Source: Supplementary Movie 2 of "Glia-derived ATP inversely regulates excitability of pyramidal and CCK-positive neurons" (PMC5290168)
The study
The authors use blue light to stimulate astrocytes expressing the light-gated channel channelrhodopsin-2 (ChR2) in the CA1 area of acute mouse hippocampal slices, and test what this does to astrocyte calcium and to the firing of nearby neurons.

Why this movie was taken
It is the control slice, with EGFP expressed instead of ChR2. Astrocytes were bulk loaded with a calcium dye (Fluo-4 or Rhod-2; which one was used here is not stated) and imaged on a confocal microscope with a 20x objective. Single greyscale panel, presumably the dye signal, brighter when calcium rises. Labels in the frames mark the period ("Base", "After stimuli"). The study's standard stimulus is 473 nm light, 0.5 s pulses at 1 Hz for 2 min; the paper warns that this light itself causes imaging artefacts while it is on. Images sampled at 0.9 Hz, played 32 times faster than real; no clock or scale bar is visible in the frames seen.

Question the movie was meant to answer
How does the calcium signal in this EGFP slice compare before and after the blue light?

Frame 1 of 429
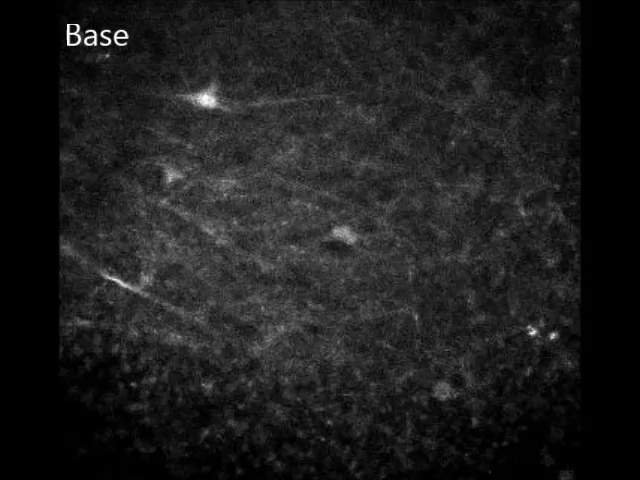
Astrocytes in this living CA1 slice stand among pyramidal neurons and blood vessels, and their fine processes wrap synapses and vessel walls. They do not fire action potentials. Their activity appears as slow calcium rises, known from other work to come largely from IP3-driven release from the endoplasmic reticulum plus entry across the membrane, and lasting seconds to tens of seconds. Such rises can accompany release of transmitters, ATP for example, that alter neuronal firing.

Here the cells carry EGFP instead of ChR2, so blue light should open no channel. Any response would have to come from light, heat or spontaneous activity, which is what this control tests.

At baseline, dye marks only a few cells clearly: one bright, star-shaped soma with tapering processes, probably an astrocyte, and two dimmer somata, one beside a dark oval that may be an unlabelled cell or vessel. The long streaks are probably processes or vessel-associated endfeet. The faint haze between them likely comes from fine processes, and the dark, grainy border may be poorly loaded tissue, possibly a cell-body layer. A single frame cannot separate high calcium from heavy dye loading, or from EGFP if it leaks into the detection channel, so the bright soma is not yet evidence of activity.

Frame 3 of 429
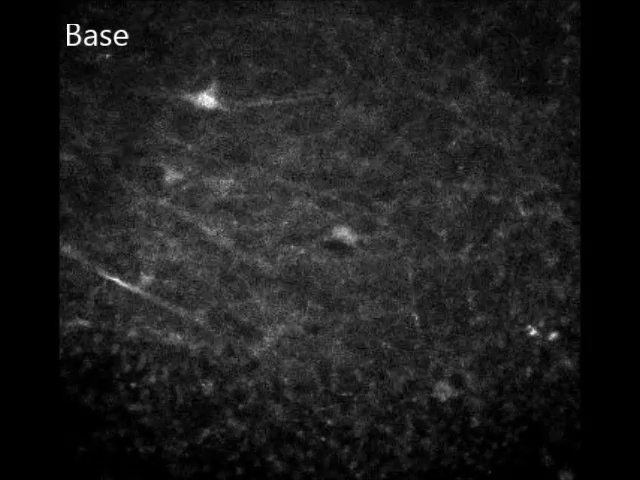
The astrocytes stay at rest over this short interval, only about one second, since the first two frames are the same acquired image. The bright star-shaped cell, the two dimmer somata and the long streak keep about the same signal, and none shows a rise spreading from a process into a soma. The small differences in the haze and in the faint patch near one dim soma are no larger than frame-to-frame noise, so they do not count as calcium events.

This is a very short stretch for astrocytes, whose somatic calcium rises in slices usually take several seconds or more to develop and fade. Brief, local calcium signals in the finest processes could also go unnoticed at this sampling rate and resolution. The steady bright soma fits heavy dye loading or a sustained high calcium level equally well, and two images cannot decide between them. For now, they give only a starting level for the later comparison.

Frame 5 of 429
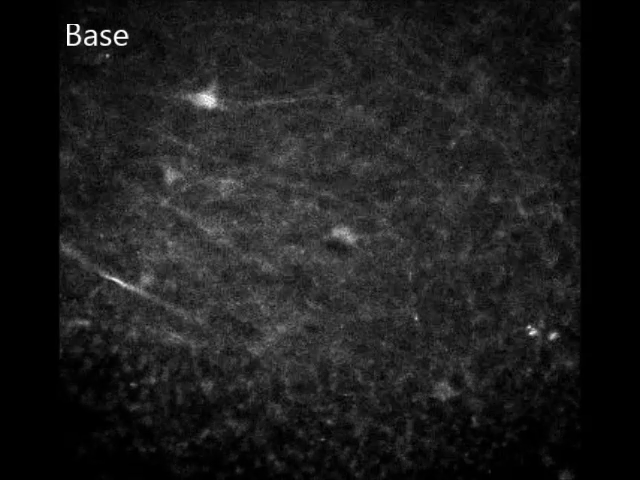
The astrocytes remain quiet, with no somatic calcium rise in roughly two more seconds of baseline. The star-shaped cell, the two dimmer somata and the long streak all hold their signal. The fine haze varies from image to image without a patch that grows, spreads or lasts, so it gives no evidence of a calcium wave passing between cells through gap junctions or released ATP.

The soma beside the dark oval keeps its level, and the oval stays dark. That fits a cell or vessel lumen that took up little dye better than a passing calcium dip, though its identity is still a guess.

With little more than three seconds seen so far, this quiet is unremarkable: in mouse CA1 slices loaded with Fluo-4, spontaneously active astrocytes averaged about one somatic event every two minutes (PMC5501536). It does not yet show how active these cells are before the blue light.

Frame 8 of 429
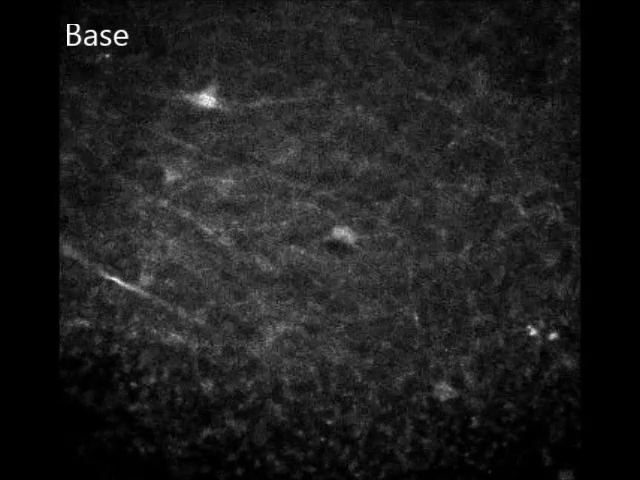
The astrocytes are still close to resting calcium about three seconds later, roughly seven seconds into the baseline. The two dimmer somata and the streak keep their signal. The star-shaped soma is perhaps 5% dimmer than at the start, too little to separate a slow calcium decline from noise. The thin process trailing from it looks slightly fainter, but it varies this much between neighbouring images, and the change does not travel toward the soma. Store release large enough to fill a soma or spread along a branch would probably build over several images, and none does so here.

The faint patch beside one dim soma and the small pale body at the edge of the grainy layer have stayed in place throughout. They are therefore more likely weakly loaded or out-of-focus cells than calcium events. The star-shaped cell's high signal still fits heavy dye loading or a sustained high calcium level.

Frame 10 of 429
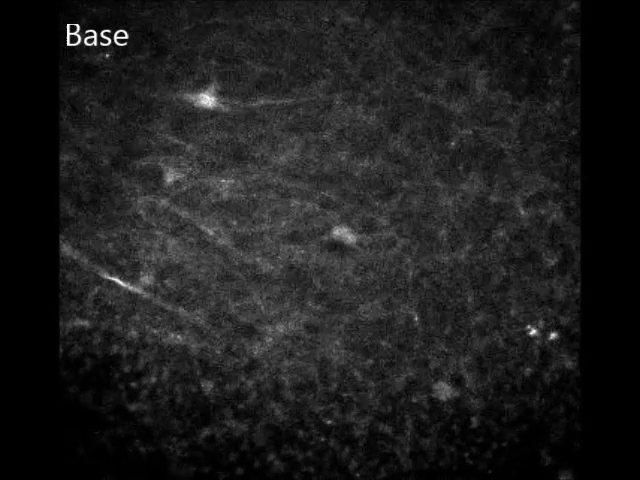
The star-shaped cell may be slowly lowering its calcium: over the first nine seconds its soma has dimmed by about 8%, while the soma beside the dark oval and the long streak have not. A slow decline confined to one soma suits calcium clearance after an earlier, unseen rise better than a change in focus or gain, though it is small. The pale body at the edge of the grainy layer is very slightly brighter than at the start. No cell shows a rise that spreads along a branch or into its neighbours.

The process trailing from the star-shaped cell, faint a moment ago, is clearer again, and the dark oval looks slightly less dark in this image. Single-image changes of this size lie within the flicker of fine structures and need no calcium event. They are weak evidence of activity when this baseline is compared with the period after the light, whereas a trend held over many images counts for more.

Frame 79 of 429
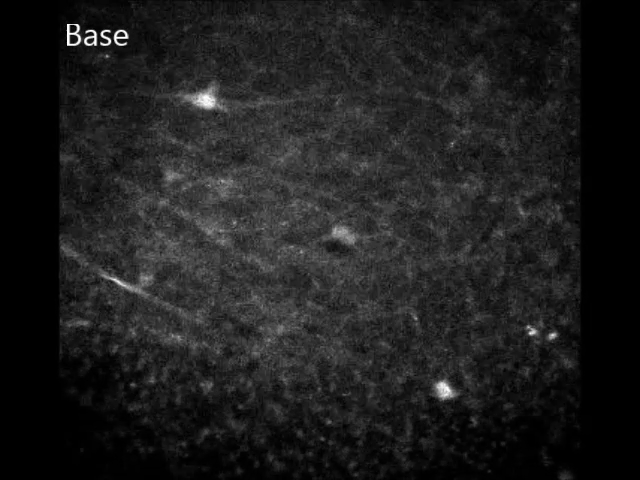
Several cells raise their calcium spontaneously and at different moments during the past 70 seconds, so this slice is active without any blue light. The small triangular soma below the star-shaped cell brightens first, peaking near 20 s. A soma far along the tissue, barely visible before, roughly triples near 30 s and has faded by about 65 s. The star-shaped soma swells to two crests near 45 and 70 s and is now falling. The cell at the edge of the grainy layer climbs slowly from about 35 s, is half-way up near 50 s and now sits near its peak at almost three times its starting signal.

Rises of tens of seconds suit store release prolonged by calcium entry. Each cell follows its own time course, and the order does not track distance, since the far soma peaks before the star-shaped cell that lies close to the first responder; a wave is therefore unlikely. The small bright spots beside the edge cell stay steady, so focus is an unlikely cause. A neuron could also be among them, since the dye does not prove cell type.

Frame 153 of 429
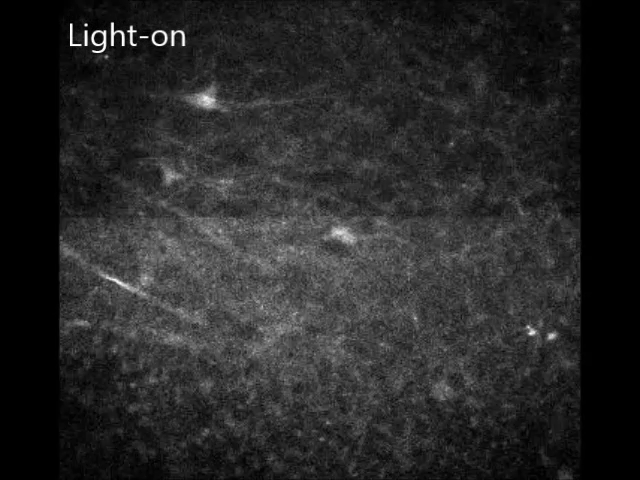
The edge cell clears its calcium, and most of that fall comes before the light: its soma is half-way down by about 110 s, low when the pulses begin near 122 s, and back near its starting level now. The rise was therefore reversible, which makes a dying cell less likely, and light cannot have started the recovery.

The small triangular soma fired its strongest event so far in the last seconds of baseline, peaking near 112 s and already fading at light onset. The star-shaped soma dipped, recovered by light onset and then sank to its lowest range about 25 seconds into the light. The distant soma stays dim. Thus no cell answers the first half minute of pulses with a clear, large rise; the triangular soma is only beginning to recover.

The broad brightening crosses unrelated structures with a razor-sharp edge and vanishes within a scan line, far faster than calcium or the dye can respond. It is light-evoked background, perhaps from excited EGFP or dye, and it adds to the tissue around the cells as much as to the cells.

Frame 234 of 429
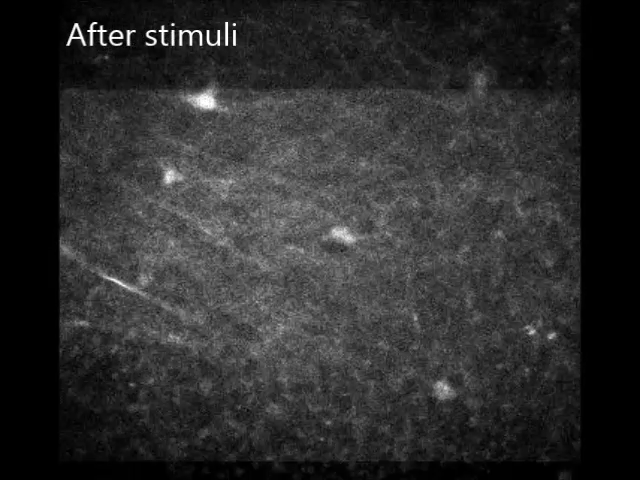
The cells keep cycling their calcium through the rest of the blue light, each on its own schedule. The triangular soma rises and falls three times, peaking about every 35 seconds. The distant soma, dim until about 70 seconds into the light, more than doubles its signal within some 20 seconds and is now partly down. The edge cell makes two small, slow bumps, and in the last ten seconds or so it and the star-shaped soma climb together. The soma beside the dark oval only creeps upward.

The larger rises match the baseline events in size and slowness, so spontaneous release explains them. Their late onset leaves a slow effect of light or heat possible, but no rise follows individual pulses and no wave links the cells.

The small bright spots near the edge cell lose about a quarter to 40% of their signal steadily over the light period after a stable baseline, without spreading out. Photobleaching by the blue light explains this better than a focus shift, and it cannot produce the somatic rises.

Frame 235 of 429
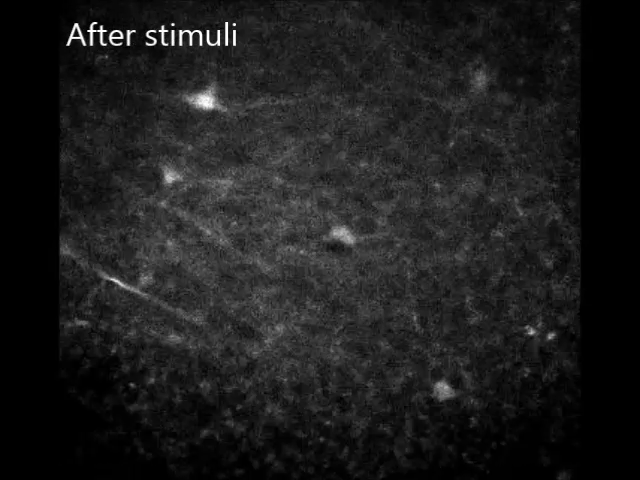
The cells' calcium shows no abrupt change as the light ends. The broad background disappears within one image, about a second, leaving the somata and haze as they appeared in unlit parts of recent scans. Calcium clearance by pumps and dye unbinding would not erase signal so uniformly across cells, haze and the grainy layer, which supports light-evoked background rather than a tissue-wide calcium rise.

The edge cell, the star-shaped cell, the triangular soma and the faint distant soma still stand out above their surroundings by about as much as they did under the light. Their slow calcium activity therefore carries on across the switch-off, as expected if the pulses were not holding it up. The slight drop in absolute soma brightness fits loss of the added background, and the dark oval regains its contrast for the same reason.

The haze has returned to its baseline level. This is the first clean image for judging recovery.

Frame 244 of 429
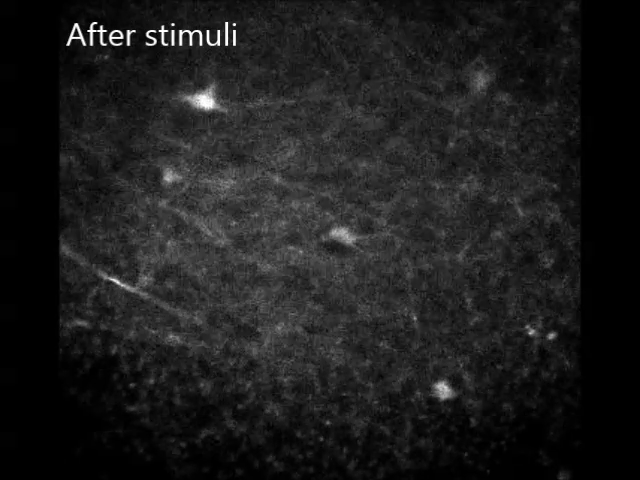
The cells move in different directions over the first ten seconds without blue light. The star-shaped soma brightens by about a tenth and the edge cell by about a third, continuing climbs that began in the last seconds of the pulses. The small triangular soma dims over the same images, coming down from its latest calcium peak, and the distant soma edges upward. A small body beside the distant soma also emerges. The soma beside the dark oval holds steady.

Opposite changes in neighbouring somata argue against focus drift or bleaching, which would affect the structures together, and suit separate cycles of store release and pumping. Because the two main rises were under way before the light went off, they are not a response to its ending. Whether the light helped start them cannot be told from one trial, though the edge cell and the star-shaped soma both rose as high before any light.

No rise travels through the haze or between somata, so there is no sign of a coordinated astrocyte response so far.

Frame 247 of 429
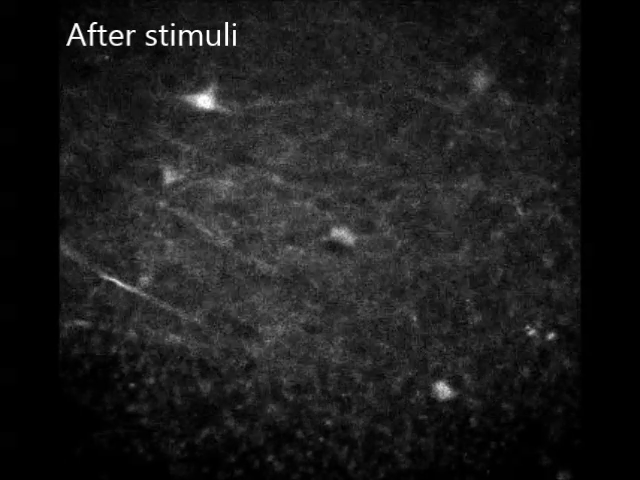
The cells hold their calcium near the levels just reached, roughly 13 seconds after the light ended. The star-shaped soma and the edge cell have stopped climbing and sit on slow crests, the distant soma edges up a little more, and the soma beside the dark oval is unchanged. Calcium release or entry matched by pumping would hold such a crest for several seconds.

The small triangular soma has stopped dimming and stays well below its last peak, as expected once a calcium rise has largely been cleared. Thin processes beside it and near the other somata come and go between single images without a lasting change, so they add no evidence for calcium events or for a new plane. No rise spreads through the haze or between cells.

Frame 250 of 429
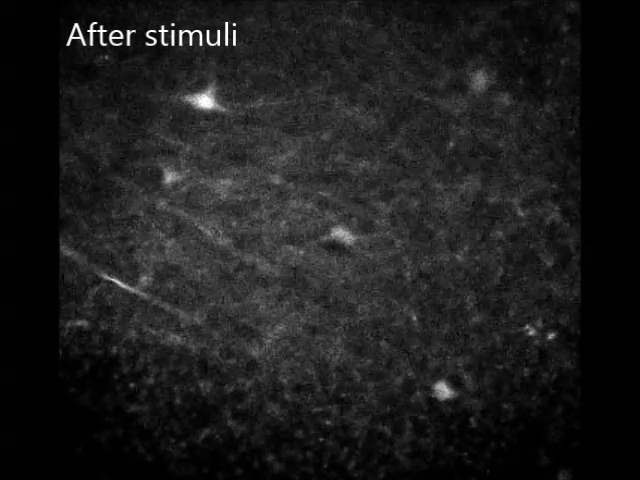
The cells show no new calcium event over about three more seconds, now some 16 seconds after the blue light ended. The edge cell and the star-shaped soma remain close to the tops of their slow rises, the soma beside the dark oval and the faint distant soma hold their signal, and no rise starts in a process or crosses the haze.

These crests outlast a typical event elsewhere: spontaneous transients in astrocytes of control rat hippocampal slices averaged about 15 seconds (PMC6277884). Prolonged release or entry, balanced by pumping, would explain the difference, and so would overlapping releases that a one-per-second scan blends together. The star-shaped and edge cells had rises of tens of seconds before the light too, so the slowness is their own habit rather than a mark of the stimulus.

The small triangular soma keeps its lowered level, as a cell between two calcium rises would.

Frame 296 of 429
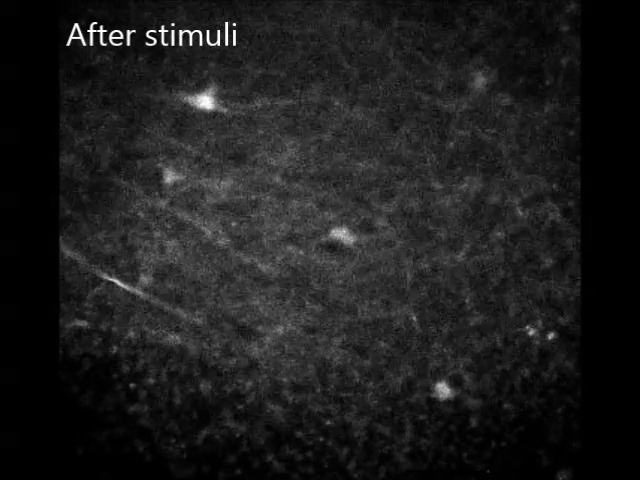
The cells continue their separate calcium cycles through the first minute or so after the light. The edge cell dips slightly, crests again about 45 seconds after the light ended and is now falling. The distant soma peaks earlier, at about 30 seconds, and has since lost roughly a quarter of its contrast. The star-shaped soma slips back, rises a little and settles above its level during the light. The small triangular soma drifts down and then begins to climb again in the last ten seconds. The small body beside the distant soma fades.

These peaks fall at different times, as independent store release cleared by pumps would give; a focus change would not raise one soma while lowering another and then reverse. The exception is the soma beside the dark oval, which creeps up slowly without a peak; a slow tissue drift explains that as well as calcium does.

The haze stays near its baseline level and no rise crosses it, so a delayed, coordinated response to the light is absent.

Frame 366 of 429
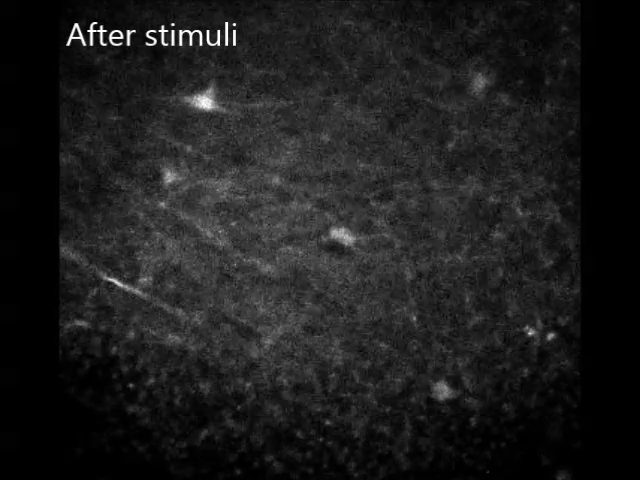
The edge cell clears most of its second large calcium elevation, falling to near its starting level about 110 seconds after the light ended, and it has just begun to rise again. Pumps and exchangers probably remove the calcium over about a minute, as they did before the light. Its return to a low level shows that the elevation was a slow event rather than a new set point.

Other cells rise while it falls. The triangular soma peaks about 90 seconds after the light and the distant soma about 10 seconds later; both then come partly down. The star-shaped soma declines slowly, and the soma beside the dark oval holds its slightly raised level. Such staggered, opposing changes exclude a general decay or bleaching and make focus a poor explanation.

The triangular and distant somata lie far apart, so their near-coincidence does not show a wave, and no rise spreads between cells. The tissue shows no coordinated late response to blue light.

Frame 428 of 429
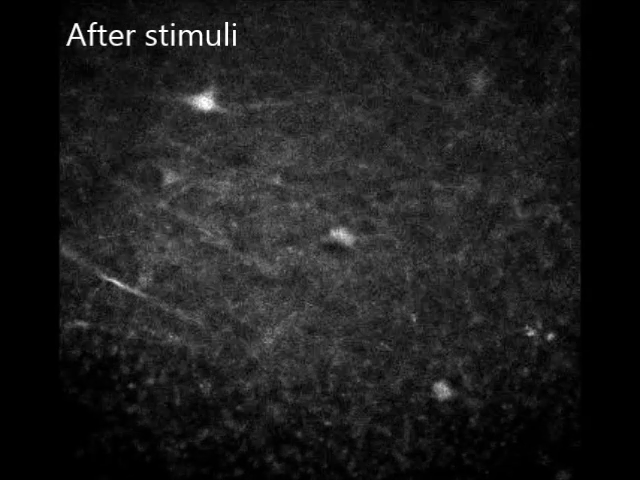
The edge cell makes a further slow calcium rise, peaking about three minutes after the blue light ended and already declining in the last ten seconds. Renewed store release or calcium entry outpacing the pumps would explain it, and repeated rises in a cell that was active before the light favour slow spontaneous cycling over a light response.

The other cells go their own ways: the triangular soma has a small bump and then dims to one of its lower levels, the distant soma sinks slowly but stays above its baseline minimum, and the star-shaped soma dips and recovers. The soma beside the dark oval remains about a quarter brighter above its surroundings than in baseline.

Compared with baseline, calcium peaks in this EGFP slice are no higher and no more frequent after the light. The low points between peaks are somewhat higher in several cells, which could be a small rise in resting calcium or a slow drift of the tissue. One slice cannot exclude small light or heat effects.

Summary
Astrocytes signal mainly through slow calcium rises, which in other work come largely from IP3-driven store release plus entry across the membrane and are cleared by pumps. These cells carry EGFP, so blue light has no channel to open. Times follow the stated 0.9 Hz; a few repeated frames leave 400 distinct images, and the light then lasts from about 122 to 241 s, the expected two minutes.

At least four cells cycle their calcium throughout. Before the light, the triangular soma peaks near 20 and 112 s, the distant soma near 30 s, the star-shaped soma near 45 and 70 s, and the edge cell near 75 s; the edge cell has largely recovered by light onset. During the light the triangular soma peaks three times and the distant soma once, late. Afterwards the edge cell peaks near 288 and 428 s, the star-shaped soma near 253 s, the distant soma near 270 and 338 s and the triangular soma near 330 s. No wave crosses the tissue.

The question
The calcium signal after the light is broadly like baseline: slow, unsynchronised events in the same cells, with no large coordinated increase. Counting clear peaks in these four cells gives seven in the 122 s before, seven in the 120 s of light and eight in the 200 s after, so events are no more frequent afterwards. The highest peaks are no higher (edge cell at frame 74 against 280, triangular soma at frame 110 against 319). A comparison of single frames misleads, since each cell is at a different point of its cycle. Frames 234–235 show the broad light-evoked background vanishing within one image, and the haze is back at its baseline level.

The movie answers the question partly. The low points between peaks are higher after the light in several cells, and the soma beside the dark oval brightens slowly, by about a quarter. Slow tissue drift, visible as a small sideways shift, could do this, and small light or heat effects cannot be excluded in one slice. In living mouse cortex, brief blue-light trains without opsins did not raise astrocyte calcium (PMC5290324), but that light was much shorter than this.

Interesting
First, cells in this slice show rises lasting tens of seconds, the edge cell's about a minute at half height. Slow store cycling is likely; in striatal slices, spontaneous store-dependent transients lasted up to 200 s in both astrocytes and putative neurons (PMC3893197). I am fairly sure of the fluctuations, since small bright spots and the haze stay steady through the baseline events, but not of the mechanism or cell type. Longer recordings with SR101, store depletion and tetrodotoxin would test this.

Second, the distant soma rose about 70 seconds into the light, and the edge and star-shaped cells climbed in its last ten seconds or so. All three had risen as high before the light, so chance timing is plausible and my confidence in a causal link is low. Repeated light trials at varied times and powers, with sham trials, would test it.

Third, the small bright spots near the edge cell lost a quarter to 40% of their signal over the light period, after a stable baseline, and did not recover. Photobleaching is the likely cause, so the light does leave a lasting mark on some fluorescence that could hide a small calcium rise. A calcium-insensitive reference dye with z-stacks would separate bleaching, focus and calcium.

